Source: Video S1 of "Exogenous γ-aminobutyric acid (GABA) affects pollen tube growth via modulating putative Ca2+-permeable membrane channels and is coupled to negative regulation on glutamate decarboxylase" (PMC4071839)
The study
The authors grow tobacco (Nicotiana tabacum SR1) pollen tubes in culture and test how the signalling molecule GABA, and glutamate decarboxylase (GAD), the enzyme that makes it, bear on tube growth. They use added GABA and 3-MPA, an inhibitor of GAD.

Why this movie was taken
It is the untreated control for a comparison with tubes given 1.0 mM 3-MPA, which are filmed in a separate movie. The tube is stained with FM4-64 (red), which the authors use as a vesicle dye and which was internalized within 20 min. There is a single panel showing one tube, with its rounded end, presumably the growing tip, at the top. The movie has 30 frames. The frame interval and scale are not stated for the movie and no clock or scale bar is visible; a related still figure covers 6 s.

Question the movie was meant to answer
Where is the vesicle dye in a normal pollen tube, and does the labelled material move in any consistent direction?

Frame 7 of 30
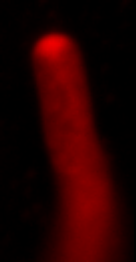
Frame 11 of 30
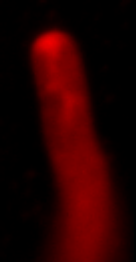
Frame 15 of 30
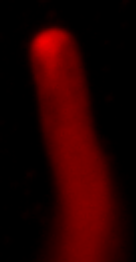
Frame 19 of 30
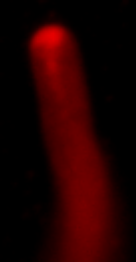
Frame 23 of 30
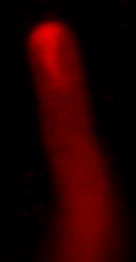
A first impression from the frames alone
The apical pool fills and empties in a near-regular rhythm of about 4-5 frames. Seen: the FM4-64 cap deepens into a plug at about frames 8, 13, 17 and 21, and each plug then lengthens or sheds label rearward. The spacing is 5, 4 and 4 frames, with a weaker, partly overlapping refill around frames 26-29. Established: pollen tubes are usually described with a standing inverted cone and a continuous reverse fountain. Inference: the cone may act as a relaxation oscillator, in which vesicles accumulate until a threshold of crowding, actin change or calcium change lets the pool spill. The background asks only about location and direction, so a rhythm would be an additional result. Only about four intervals are visible and their sizes are uneven.

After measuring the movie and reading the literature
Pollen-tube tip sends label rearward in repeated bursts
In one growing tobacco pollen tube the dye-filled membrane pool at the tip bulged backward five times in 24 frames, and at least two of the bulges travelled down the tube, but the tip never emptied and a clock-like rhythm did not pass the test over the whole movie.

A growing pollen tube keeps a cone of vesicles at its tip; cytoplasm streams forward along the sides and back down the centre, the reverse fountain. The claim tested is that this tobacco tube's cone fills and empties in a near-regular rhythm of four to five frames.

The rhythm comes first because it fails. Over all 30 frames neither spectrum nor autocorrelation exceeds correlated noise (p=0.36, 0.80). The spectral test would catch a strict rhythm 80-100% of the time in synthetic data, but a loose one only 24-51%. In the window the reader chose, frames 7-30, the spectrum is suggestive (p=0.04) and the autocorrelation is not (p=0.15). A gap of seven to eight frames follows the first plug.

The plugs are real. Label just behind the cap, measured relative to the cap, peaks at frames 9, 13, 17, 21 and 26, within one frame for six choices of region; four of five survive a stricter rule. Ratios were needed because each frame seems to have been rescaled. The background is still while the tip advances, so the tube is growing.

Label moves rearward. In five of five neighbouring segments the best match is one frame later, about 14 pixels per frame. Three of five plugs can be followed to the next segment, two of five well back, and one of five without a break. The cap never empties: its share stays near 11-13%, dips slightly at three plugs, and relative to the shank it rises through plug 17. Coupling to growth is not significant (p=0.25).

I conclude that, in this tube, membrane leaves the tip in gusts of unequal reach. What drives them is untested. At the paper's growth rate a frame would be roughly 4-6 s and plugs 15-25 s apart; this is inference. Tip focus and sideways drift of the cone track the plugs poorly, but one focal plane leaves tilt possible.

The 3-MPA movie lacks these peaks, but its swollen tube is not elongating, and there is no second control.

The paper reports reverse-fountain streaming, no rhythm; Fig. 7H shows caps of changing length without comment. Among papers I opened, a review says apical FM4-64 oscillates with growth. Two Parton papers, unopened, name periodic membrane traffic and apical accumulation in their titles and may already cover this. It is a modest, unreplicated case of a known kind.

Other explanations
1. Irregular flow-driven gusts that look regular by chance: most likely timing model, ~60%. For: whole-movie test negative; p=0.07-0.58 with the first gap. Against: p=0.005-0.07 for the four chosen intervals alone; a loose rhythm would often be missed by the test.
2. Plugs follow ordinary growth oscillation or a faster mode of it: ~20%. For: growth varies and leads the ratio by 2-3 frames, r~0.4. Against: p=0.25 on phase randomisation.
3. Plugs are the cone swinging in and out of the focal plane: contributes perhaps 15%. For: a single plane; the cone drifts sideways by several px. Against: little correlation with tip sharpness (0.18) or lateral position (-0.30), and ordered rearward travel.
4. Rescaling or stage drift: under 5%.
5. Aliasing of faster events by the unknown interval: cannot be tested.

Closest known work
NEAREST OPENED: PMC7573165, a review saying that apical FM4-64-stained endocytosis oscillates with growth rate. Same: oscillating apical FM4-64. Differs: coupled to growth; no rearward packets in the passages read. Left as new: a count of packets leaving rearward, unequal travel, with the cap staying filled, in one tube.
NEAREST OVERALL, NOT OPENED (not in the open collection): Parton et al. 2003 J Cell Sci, 'Pollen tubes exhibit regular periodic membrane trafficking events in the absence of apical extension', title seen in PMC6092427, PMC3095309 and PMC2955533; PMC6092427 cites it for oscillations in non-growing tubes. It may already contain this. Parton et al. 2001 J Cell Sci, 'Dynamics of the apical vesicle accumulation and the rate of growth are related in individual pollen tubes', cited in PMC5293803 (opened) for FM4-64 filling the apical cone in lily and tobacco; its periods unchecked.
PMC4107278 (opened): tobacco growth periods 59 s longitudinal, 30 s transverse in isotonic medium; no vesicle result in the passages read.
PMC6092427 (opened): lily growth pulses of 39 s, including double modes; a growth analysis.
PMC4844360 (opened): inverted cone and reverse fountain; no pulsed spilling in the passages read.
PMC2955533 (opened) and PMC3095309 (opened): tobacco; no vesicle rhythm found in the passages read.

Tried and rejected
Against the reading: whole-movie spectrum and autocorrelation; growth coupling p=0.25; pool area and depth at 60% of maximum lack the 4-frame rhythm and follow the long tails at 1-3, 10 and 22-27; farther bins peak at other frames too (6-7, 20, 28), which do not match the plug series; plugs 13 and 26 do not visibly travel by the peak rule. My own statement that the cap does not empty is also qualified: small dips in 3 of 5 and a clear cap/shank fall around 26. Artefacts of drift, saturation, repeats, focus and lateral wobble did not explain the plugs. Matching Fig. 7H to movie frames was only by eye and is not relied on. McKenna et al. 2009 was not open; identifier PMC2635015 was an unrelated paper.

